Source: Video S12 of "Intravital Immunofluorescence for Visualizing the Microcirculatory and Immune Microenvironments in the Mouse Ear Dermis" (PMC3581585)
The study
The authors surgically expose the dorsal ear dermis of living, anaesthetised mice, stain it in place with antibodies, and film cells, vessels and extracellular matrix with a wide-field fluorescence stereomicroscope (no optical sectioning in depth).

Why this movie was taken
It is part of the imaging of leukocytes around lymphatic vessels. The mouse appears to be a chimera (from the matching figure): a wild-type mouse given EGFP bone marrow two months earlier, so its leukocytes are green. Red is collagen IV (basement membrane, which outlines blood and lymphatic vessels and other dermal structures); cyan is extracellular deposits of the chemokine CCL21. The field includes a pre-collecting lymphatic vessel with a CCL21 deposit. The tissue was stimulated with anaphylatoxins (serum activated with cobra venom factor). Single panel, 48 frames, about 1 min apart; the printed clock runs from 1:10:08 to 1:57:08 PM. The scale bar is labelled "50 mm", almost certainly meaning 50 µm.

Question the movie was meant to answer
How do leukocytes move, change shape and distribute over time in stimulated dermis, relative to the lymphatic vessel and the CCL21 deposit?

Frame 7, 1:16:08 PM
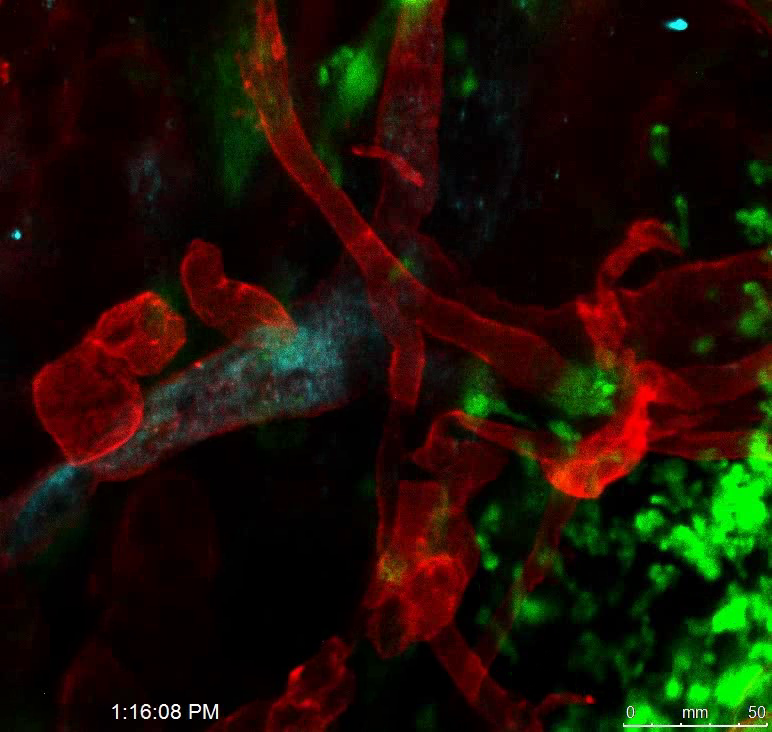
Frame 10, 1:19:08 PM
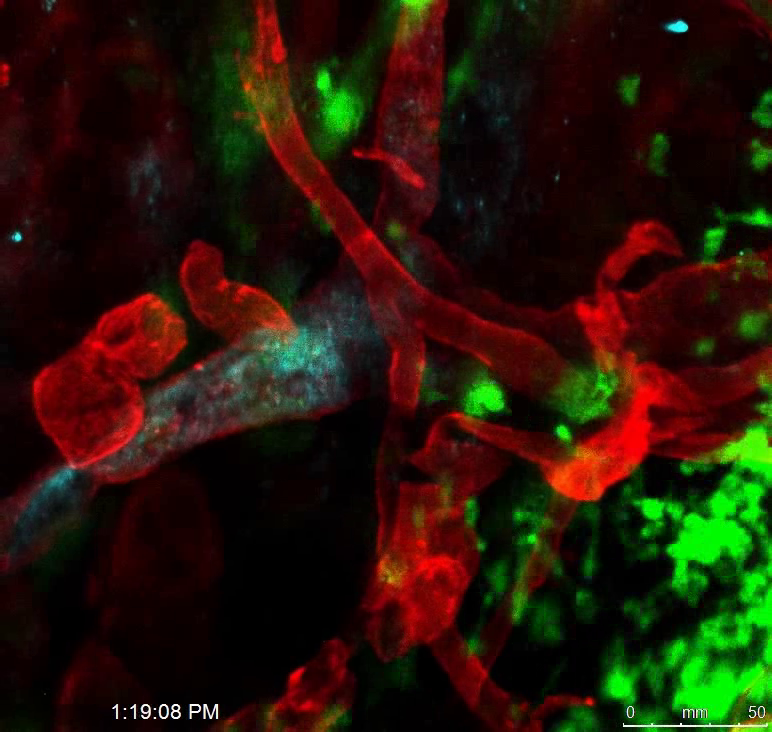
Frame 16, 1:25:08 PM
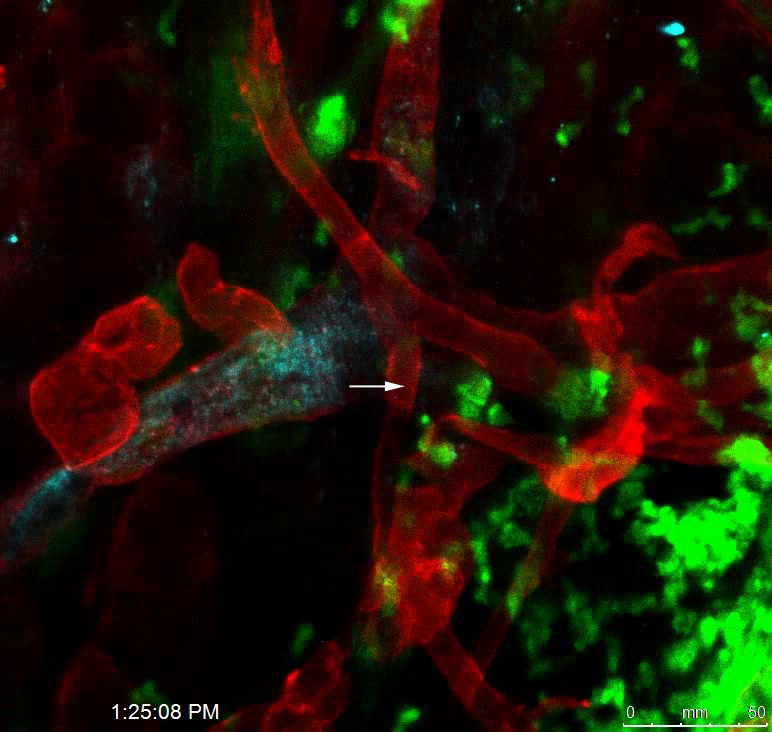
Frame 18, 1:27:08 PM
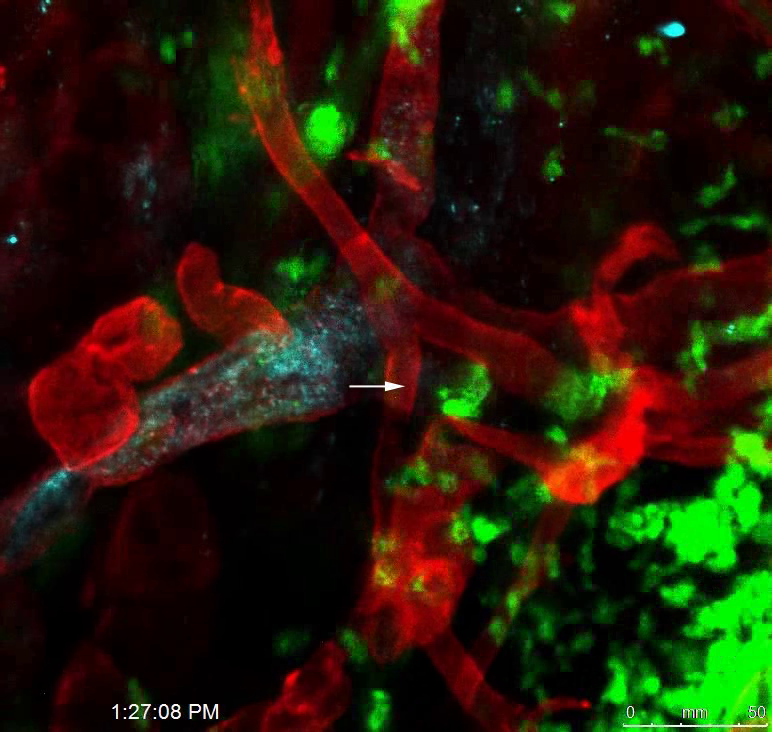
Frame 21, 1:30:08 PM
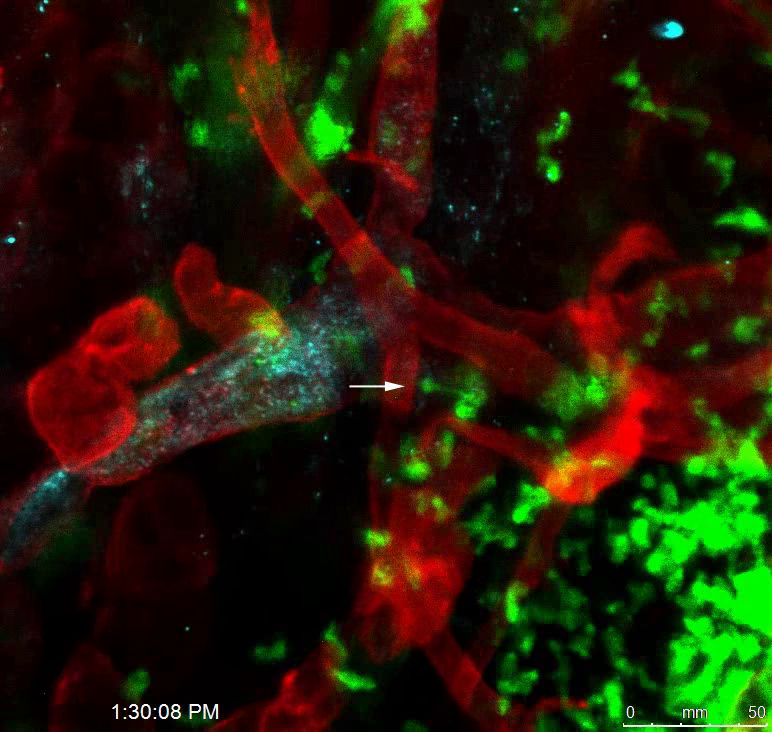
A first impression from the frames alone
The aggregate may pulse: repeated compact and loose phases, about 6-8 min apart. The frames show the same island compact at about 1:12-1:15, 1:19-1:20, 1:24-1:28, 1:36-1:38, 1:43-1:44 and 1:50-1:52, and looser at about 1:16, 1:22-1:23, 1:30-1:33, 1:40-1:42, 1:46-1:48 and 1:54-1:55. Most of these by-eye intervals are similar; one, from about 1:26 to 1:37, is longer and may hide a weak cycle near 1:33, when a compact knot re-formed. The notes treat this turnover as irregular. Established knowledge: swarming neutrophils relay LTB4, and chemoattractant receptors desensitise. Inference: release, gathering, desensitisation and dispersal could make the aggregate an excitable, quasi-periodic system. The timing is judged by eye from saturated images, and a slow cycle of focus or vessel tone could imitate it.

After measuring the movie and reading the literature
Immune-cell clump loosens and tightens, no proven rhythm
In one movie of inflamed mouse skin, one clump of immune cells really does tighten and loosen over minutes, but the suggested 6-8 minute pulse could not be told apart from irregular cell turnover in a 47-minute recording.

One island in one movie was tested; no mechanism can be. The dense EGFP island beside the collagen IV node changes texture: solid in some minutes, knots with dark gaps in others. Ten of the first reader's twelve phases score on the claimed side of a compactness index; 1:19-1:20 and 1:54-1:55 do not. The contrast is about one SD, larger than at any other circular shift of the labels, and weak in the neighbouring mass. Because the labels came from these frames, this confirms a real alternation, not a period.

The recording has a flaw: eleven frames are about 20-30% dimmer in fixed red and cyan structures, and some fall in loose calls. I first suspected that this made the loose phases. It did not: dropping all dim frames raised the contrast to 1.26-1.34 SD. Collagen sharpness, a focus control, is unrelated to the index and has no rhythm, and neither does gain.

The pulse is the weak part. Autocorrelation at 6-8 min is at most 0.16. The index peaks at 5.9 min with p 0.095 raw and 0.20 corrected. Perimeter over area is the best case for the reader: near 6 min, nominal p down to 0.003, 37% of raw variance. But the raw signal lies in the second half of the movie, and over 20 measures the familywise p is 0.19 raw and 0.30 corrected. Smoothed random series give by-eye intervals of similar spacing and regularity. Sensitivity is limited: one positive control failed and another was passed only for strong pulsing. A faint rhythm near 6 min stays possible, about one in ten. Dense clusters in S7 and S8 showed none (0 of 2), at coarse sampling.

Crowd turnover is the simplest explanation, by inference. The authors report about 25 µm/min after stimulation, so cells enter, leave and overlap within minutes. Exit from transient neutrophil clusters is already described. The proposed step from desensitisation to dispersal is doubtful: GRK2 desensitisation is reported to arrest swarming cells and stabilise clusters, although Cxcr1 desensitisation in zebrafish does limit clustering. The cells here are EGFP leukocytes, not shown to be neutrophils, and LTB4 was not tested.

The passages searched and Figures 5, 6, 8 and S3 do not report pulsing. Figure 6d largely crops the island out and Figure 6e is too sparse. Verdict: real irregular remodelling in one island; oscillation not demonstrated.

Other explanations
A) True quasi-periodic swarm, about 10%. For: border measure and composite both peak near 6 min; the reader's suspected weak cycle at 1:33 would make the calls nearly even. Against: familywise p 0.19-0.30, composite p 0.095-0.20, first half of the movie negative, area and core show no such peak.
B) Brightness artefact as the main cause, about 2%. For: 11 dim frames, some in loose calls at 1:16, 1:33, 1:46-1:47 and 1:55. Against: contrast grows to 1.26-1.34 SD when they are dropped; gain has no 5-9 min rhythm (p 0.86).
C) Focus or vessel tone, about 3%. Against: collagen IV sharpness is uncorrelated with the composite (r -0.17 to 0.00) and has no rhythm (p 0.81-0.94). Red-channel shape measures in the node were also negative. Depth motion of the cells themselves is untested.
D) Exchange with the lower mass or beyond the image edge as the main cause, about 5%. For: the island touches the border and often meets the lower mass. Against: lower-mass composite and core are not anticorrelated beyond r -0.08 and -0.11. The edge cannot be tested.

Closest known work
Nearest: PMC9038224 (opened, passages): review stating that neutrophils leaving clusters and re-routing to others is often observed in transient swarming in infected mouse tissue. Same: clusters turn over. Differs: no fixed period in the passages read. What would be new is only a regular period, which is not shown here. It and PMC8648768 (opened) describe GRK2 desensitisation as arresting cells and stabilising clusters, against the proposed desensitise-then-disperse step.
PMC6856356 (opened, opening passages): zebrafish wounds; Cxcr1 desensitisation limits clustering, Cxcr2 supports dispersal, described as self-resolving, not cyclic. This partly supports a desensitisation role.
PMC7372224 (opened, passages): LTB4/connexin calcium signals in zebrafish swarms; contrasts pulsatile slime-mould aggregation with a seeding cluster as attractant source.
PMC10865387 (abstract in search only): Dictyostelium cAMP waves at about 6 min intervals.

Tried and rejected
Spectral and autocorrelation tests against AR(1); Lomb-Scargle without dim frames: one of 15 measures below 0.05 in a check. Block-shuffle familywise test over five regions. Positive controls: real frames respliced into a strict 7-frame cycle were detected in only 0-20% of runs, so single measures separate the frame classes weakly and this control failed. Gap filling in 4 of every 7 frames gave familywise p at or below about 0.05 in 0 of 4 runs at 5 px, 2 of 4 at 9 px and 3 of 4 at 13 px (0.053 counted as a hit in none). The null is therefore informative only for strong pulsing. My first idea, that the dim frames largely explain the loose phases, was rejected by a check. No cell tracking: the island is saturated.

